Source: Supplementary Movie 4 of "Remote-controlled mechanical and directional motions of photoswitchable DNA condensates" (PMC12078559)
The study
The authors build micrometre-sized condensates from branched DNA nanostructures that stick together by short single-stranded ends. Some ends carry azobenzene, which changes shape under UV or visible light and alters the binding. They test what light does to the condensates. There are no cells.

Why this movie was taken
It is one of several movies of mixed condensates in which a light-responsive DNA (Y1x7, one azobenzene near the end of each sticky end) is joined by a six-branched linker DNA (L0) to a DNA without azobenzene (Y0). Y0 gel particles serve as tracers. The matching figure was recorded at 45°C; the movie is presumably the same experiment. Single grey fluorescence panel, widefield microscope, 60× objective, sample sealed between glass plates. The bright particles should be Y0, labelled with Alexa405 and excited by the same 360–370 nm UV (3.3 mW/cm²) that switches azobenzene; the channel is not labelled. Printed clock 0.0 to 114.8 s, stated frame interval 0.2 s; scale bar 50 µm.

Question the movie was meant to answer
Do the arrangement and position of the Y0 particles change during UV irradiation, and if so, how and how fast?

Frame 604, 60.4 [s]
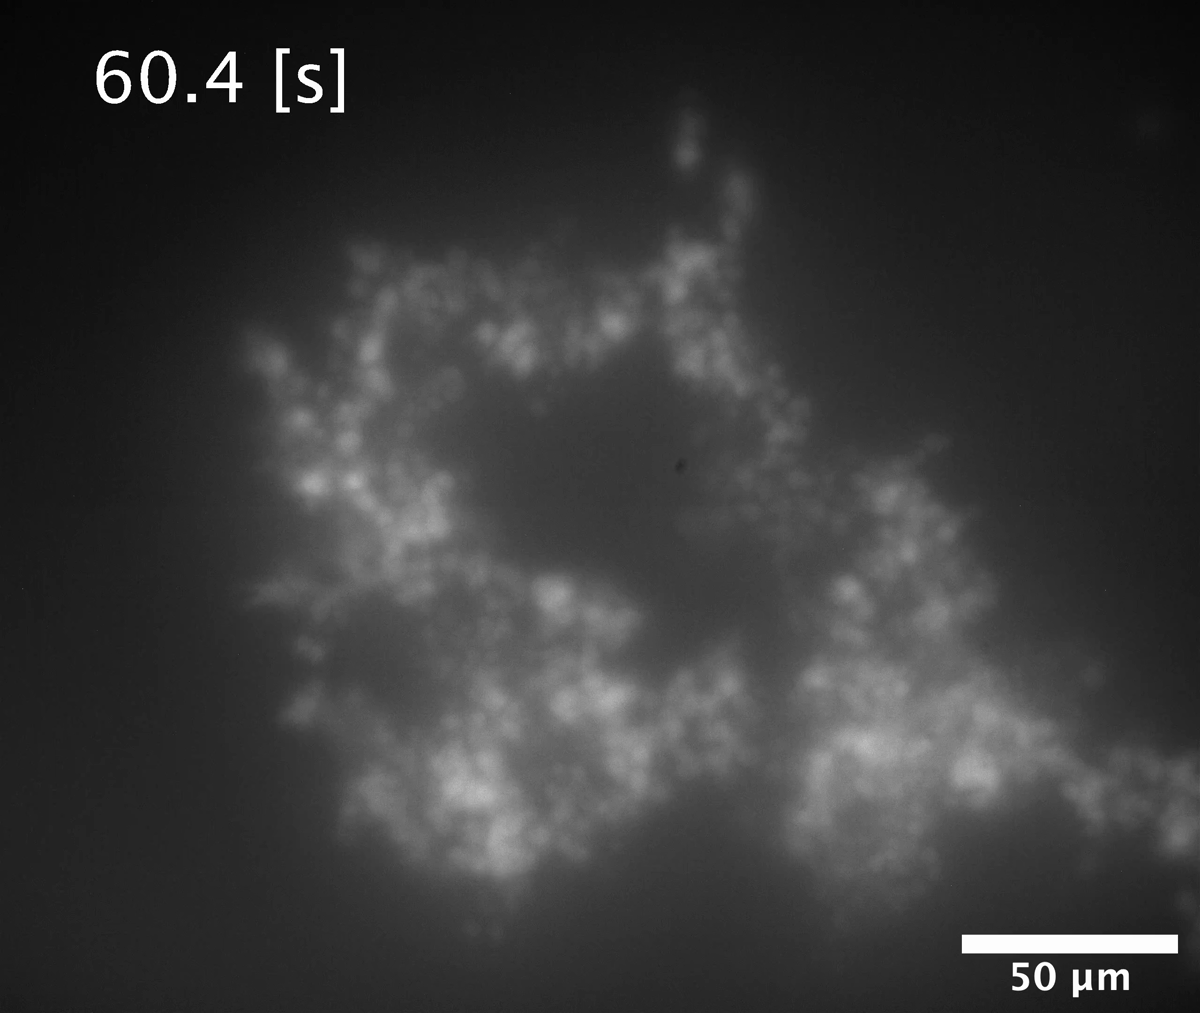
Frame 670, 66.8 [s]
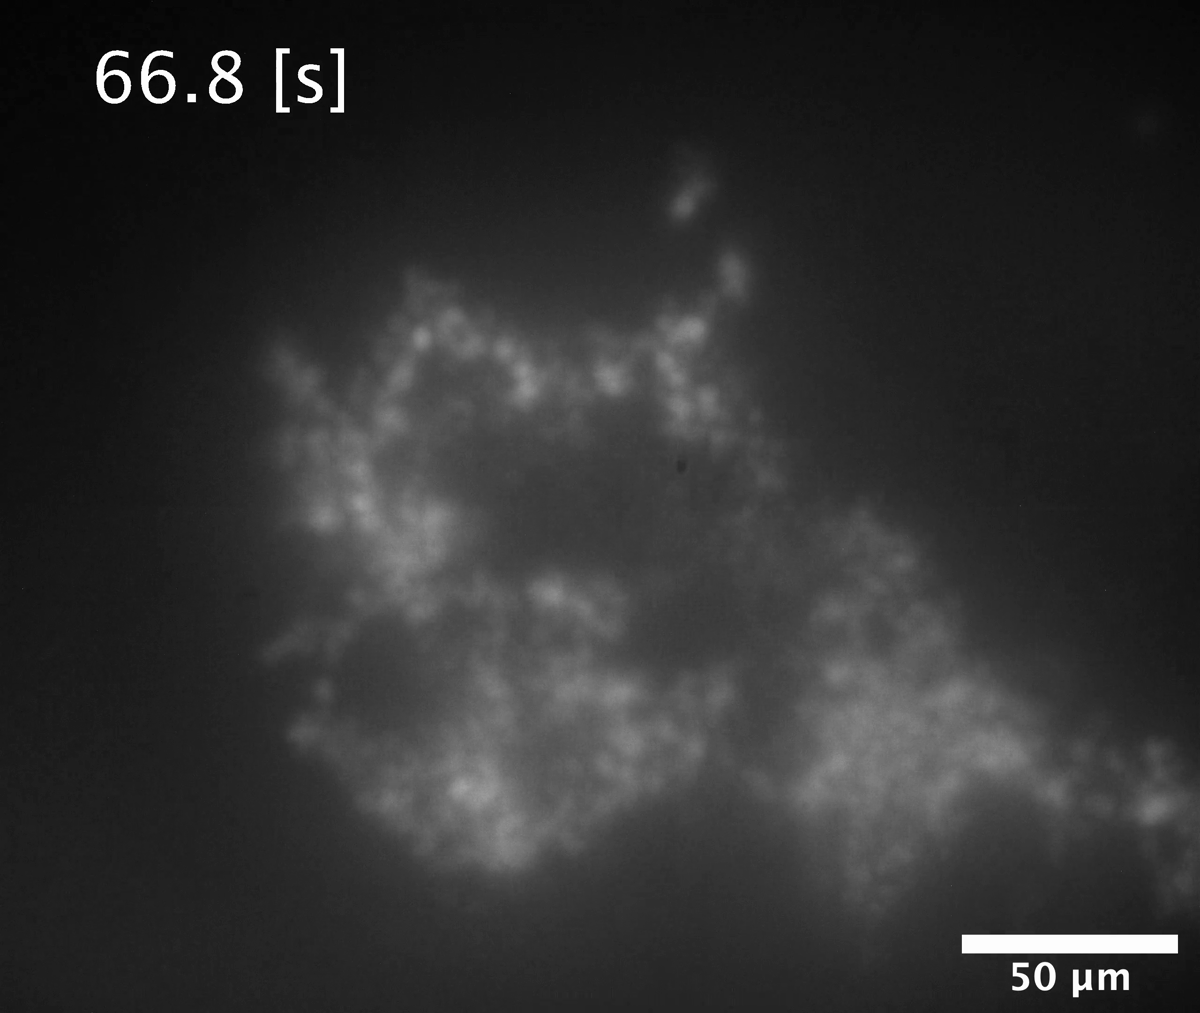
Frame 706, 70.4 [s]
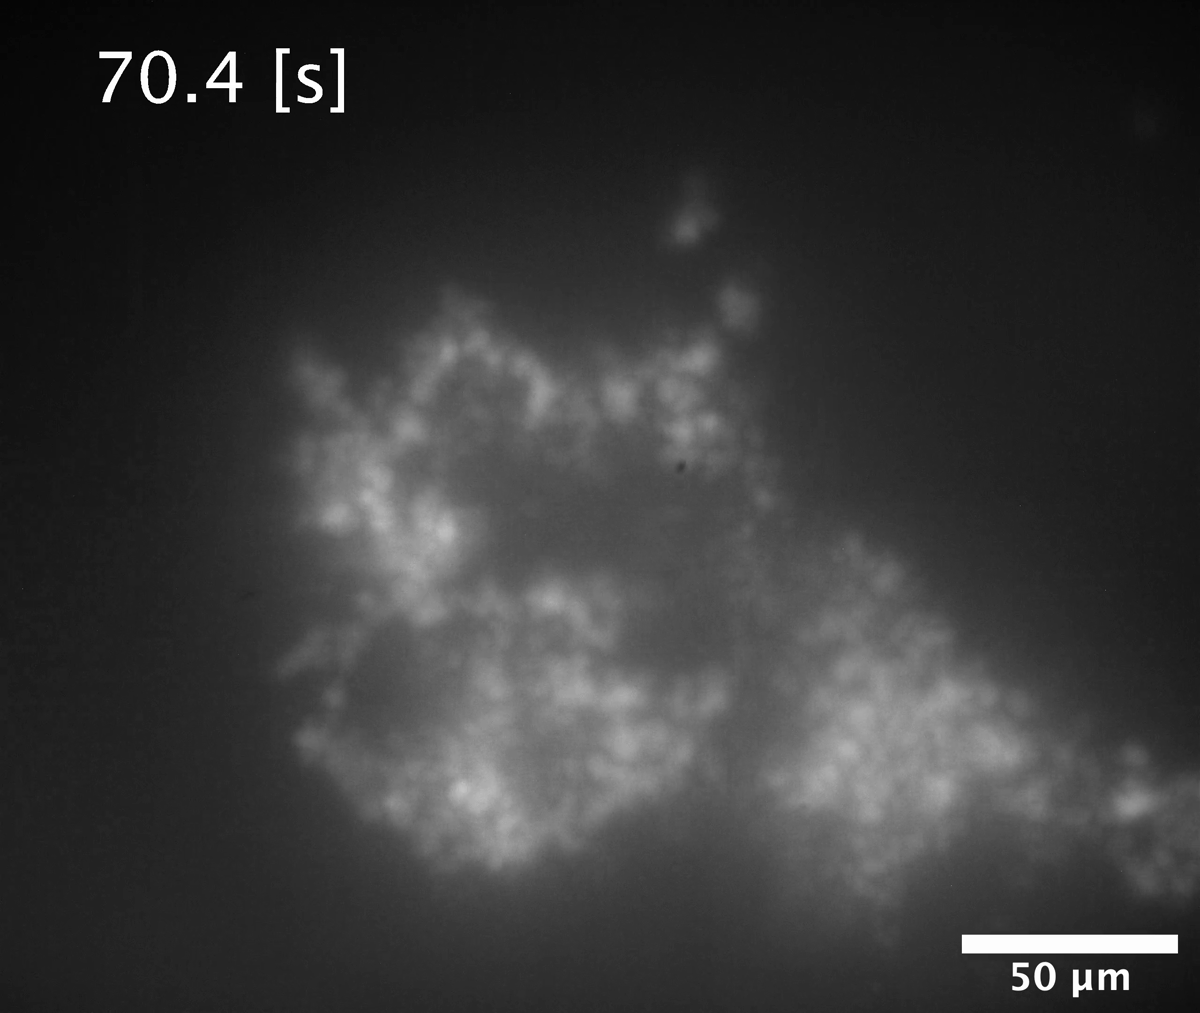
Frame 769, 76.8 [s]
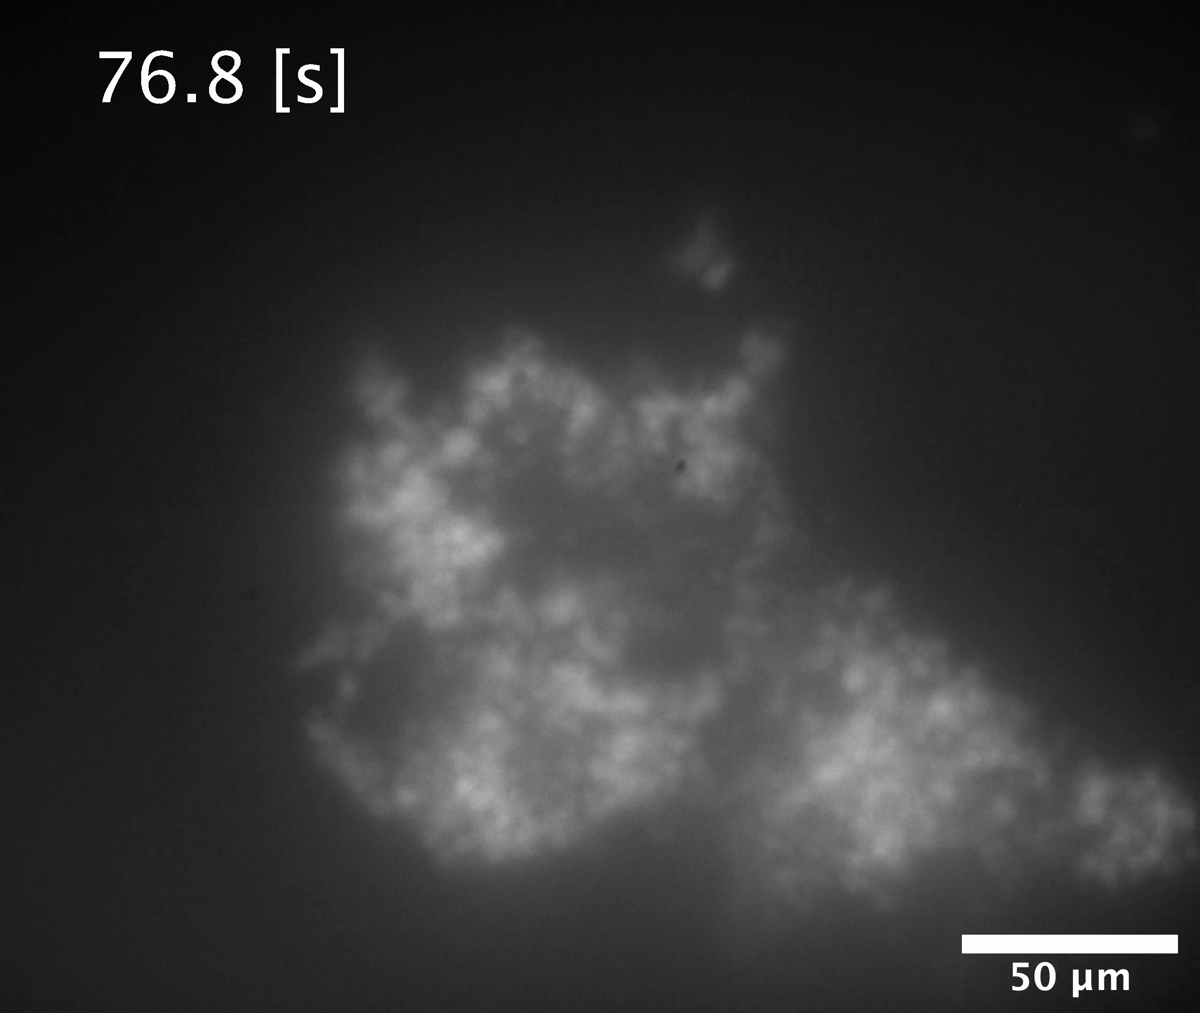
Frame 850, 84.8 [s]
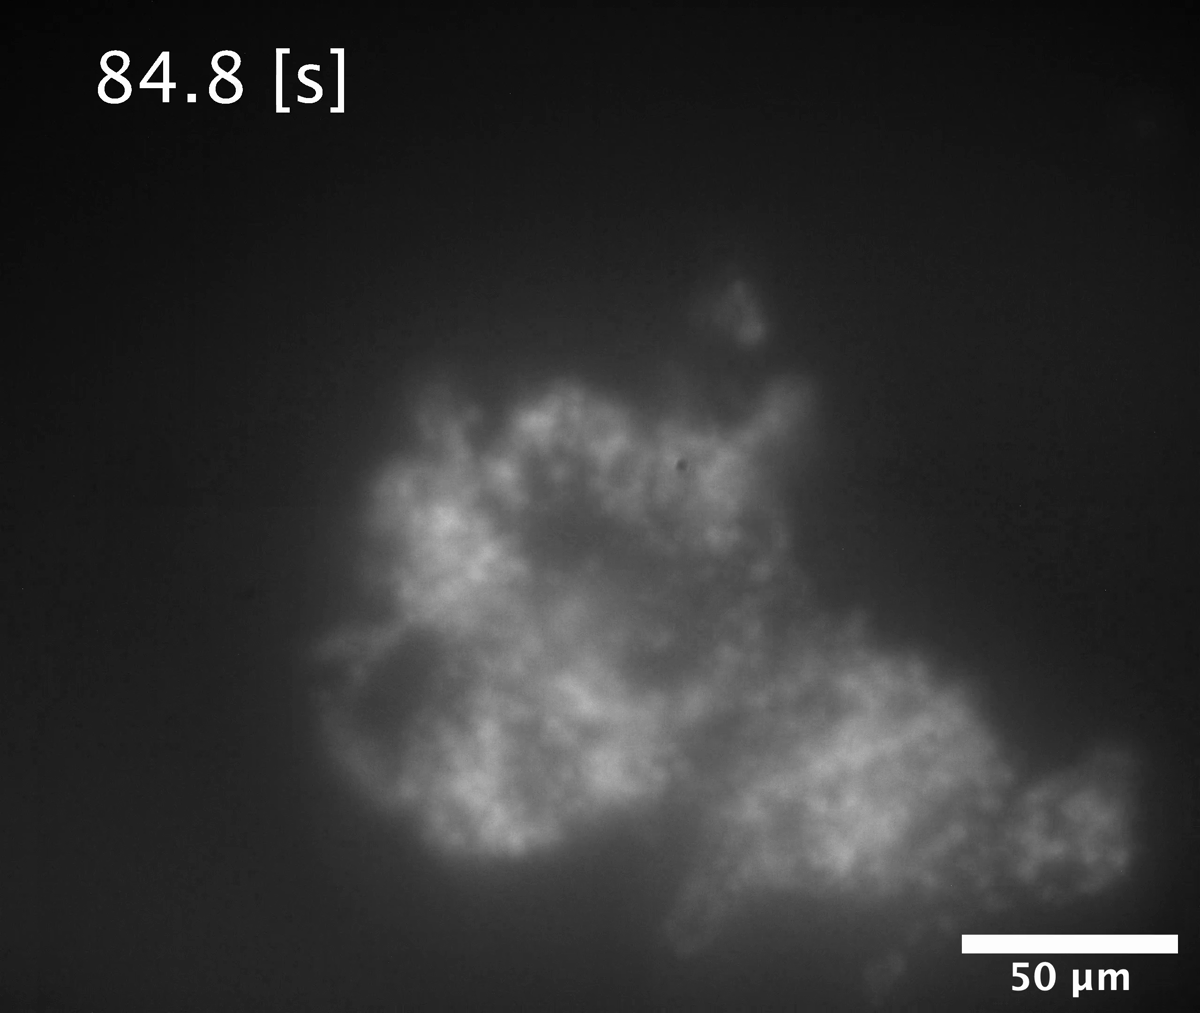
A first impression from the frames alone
Separated Y0 pieces travel together and then join, as if tied by an unseen tether. Seen: the farther tip keeps pace with the nearer one across roughly 14-20 µm of dark space, becomes drawn out toward it around 88-98 s, and joins it by about 105 s. Inference: unlabelled Y1x7 probably forms a contractile filament between them; alignment of the far tip along the gap would fit a pull. Shared flow and out-of-focus Y0 could also explain it. This is the movie's best indirect view of the unlabelled matrix.

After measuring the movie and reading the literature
Separate DNA clump pulled in across dark gap
In a light-softened DNA network, one clump that looks detached first lags behind and then follows and joins the shrinking mass, perhaps because unlabelled sticky DNA still links them, although that link is never seen in this movie.

The cause of this event cannot be tested in this movie: the photoresponsive DNA (Y1x7) is not recorded during the collapse, there are no free beads and no depth information. What can be seen is one event, one clump in one movie.

As UV softens the mixed network, the structure shrinks. At its upper edge a small labelled Y0 clump appears separate, follows the nearest tip and joins it by 105 s. The first description needs correcting. The gap grew from 14 µm at 60 s to 23 µm at 74 s, then fell to 8 µm at 103 s. The clump was slower than the tip in 15 of 16 samples before 76 s and at least as fast in 25 of 26 after. It was already elongated at 37-60 s. Its axis was 60-74° away from the neighbour's direction at six of six times to 77 s, and aligned within 15° only from 85 s. Earlier frames show it beside the cluster that became the near arm: it is a trailing end left behind, not an independent arrival.

Its vertical motion follows the near tip in three of three time blocks (0.77-0.79), and no time shift reproduces the detrended correlation (0.63). The remote body does not match overall. Against this, sideways coupling weakens to 0.44 and then 0.21, and in the first block the remote body matches sideways too (0.70). In spread Movie 3, pieces 14-20 µm apart also share velocity early on (0.53-0.72), so keeping pace is not proof of a tether. No in-focus Y0 bridge above about 2 grey levels crosses the gap.

By inference, the best explanation is that Y0-poor, probably Y1x7-rich material still joins clump and arm (about 60%). Common origin, local vertical coupling, a gap that lengthens and then shortens, and rejoining support this. A straight contractile filament between these tips is less likely (25%), given the early misalignment. Some outer arms in the paper's two-colour images look mainly Y0, so Y1x7 here is not assured. Local flow and defocused Y0 remain open.

The source paper already gives the general mechanism: liquefied Y1x7 wets cross-linked Y0 and folds it. Its 72 s panel includes this clump without comment. Bridges of one liquid joining solids are known elsewhere. What is left as new is a measured lag and retrieval of a single piece. Imaging labelled Y1x7 during collapse, with free beads outside, would settle it.

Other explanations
1. Shared local flow or a common unlabelled medium without a thread (about 22%). For: mean-subtracted velocity correlation at 14-20 µm is 0.72, 0.62, 0.53 (0.12 late) in 4 time points of spread Movie 3, and 0.59-0.74 in 4 of the main movie; affine-subtracted 0.20 to -0.03 and 0.32-0.44. Keeping pace thus does not diagnose a tether. Against: no measured support; no free moving specks in the cleared region reveal any flow, so it is untested.
2. Dim or out-of-focus Y0 bridge (about 13% alone). For: widefield; sharpness and shape change. Against: an in-focus bridge of more than about 2 grey levels would have been seen; a broad defocused one is not excluded.
3. Stage drift (under 2%): the remote body does not share the motion overall; the dark speck stays fixed on the sensor.
4. Frame, display or bleaching artefact (under 1%): no identical consecutive kept frames; brightness jumps occur but the tracked motion continues through them.
5. Chance drift of a loose piece (about 2%): directed motion at roughly 1-2 µm/s for 40 s.

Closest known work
Nearest: PMC12078559 (source; opened): same movie and the general cause, collapse of linked Y0 by Y1x7 wetting. Left as new: only the measured lag, late alignment and rejoining of one piece.
PMC12080324 (passages opened): a minority aqueous phase bridges silica particles into a gel; bridges imaged. Same: aqueous liquid bridges attract particles. Differs: no DNA, light or retrieval across a long gap.
PMC13308056 (passages opened): condensates bundle microtubules by capillary bridges; forces measured. Same: condensate capillarity joins solids. Differs: other solids, no 14-23 µm gap.
PMC11243323 (search abstract only): capillary forces in liquid-in-liquid systems as condensate models.

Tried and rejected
An automatic peak tracker lost the near tip after about 75 s, so positions were hand-anchored and velocities taken by template matching. The whole-body affine fit left residuals of 0.3-0.8 µm/s: weak alone. Free debris as flow tracer: none usable. Pair correlation as a tether test: rejected, since Movie 3 also gives high values; its shortest-distance bins are inflated by shared templates. Whole-run sideways correlation (0.83) overstates coupling, since it is 0.44 and 0.21 in the later thirds. Other candidate islands were viewed, not measured.

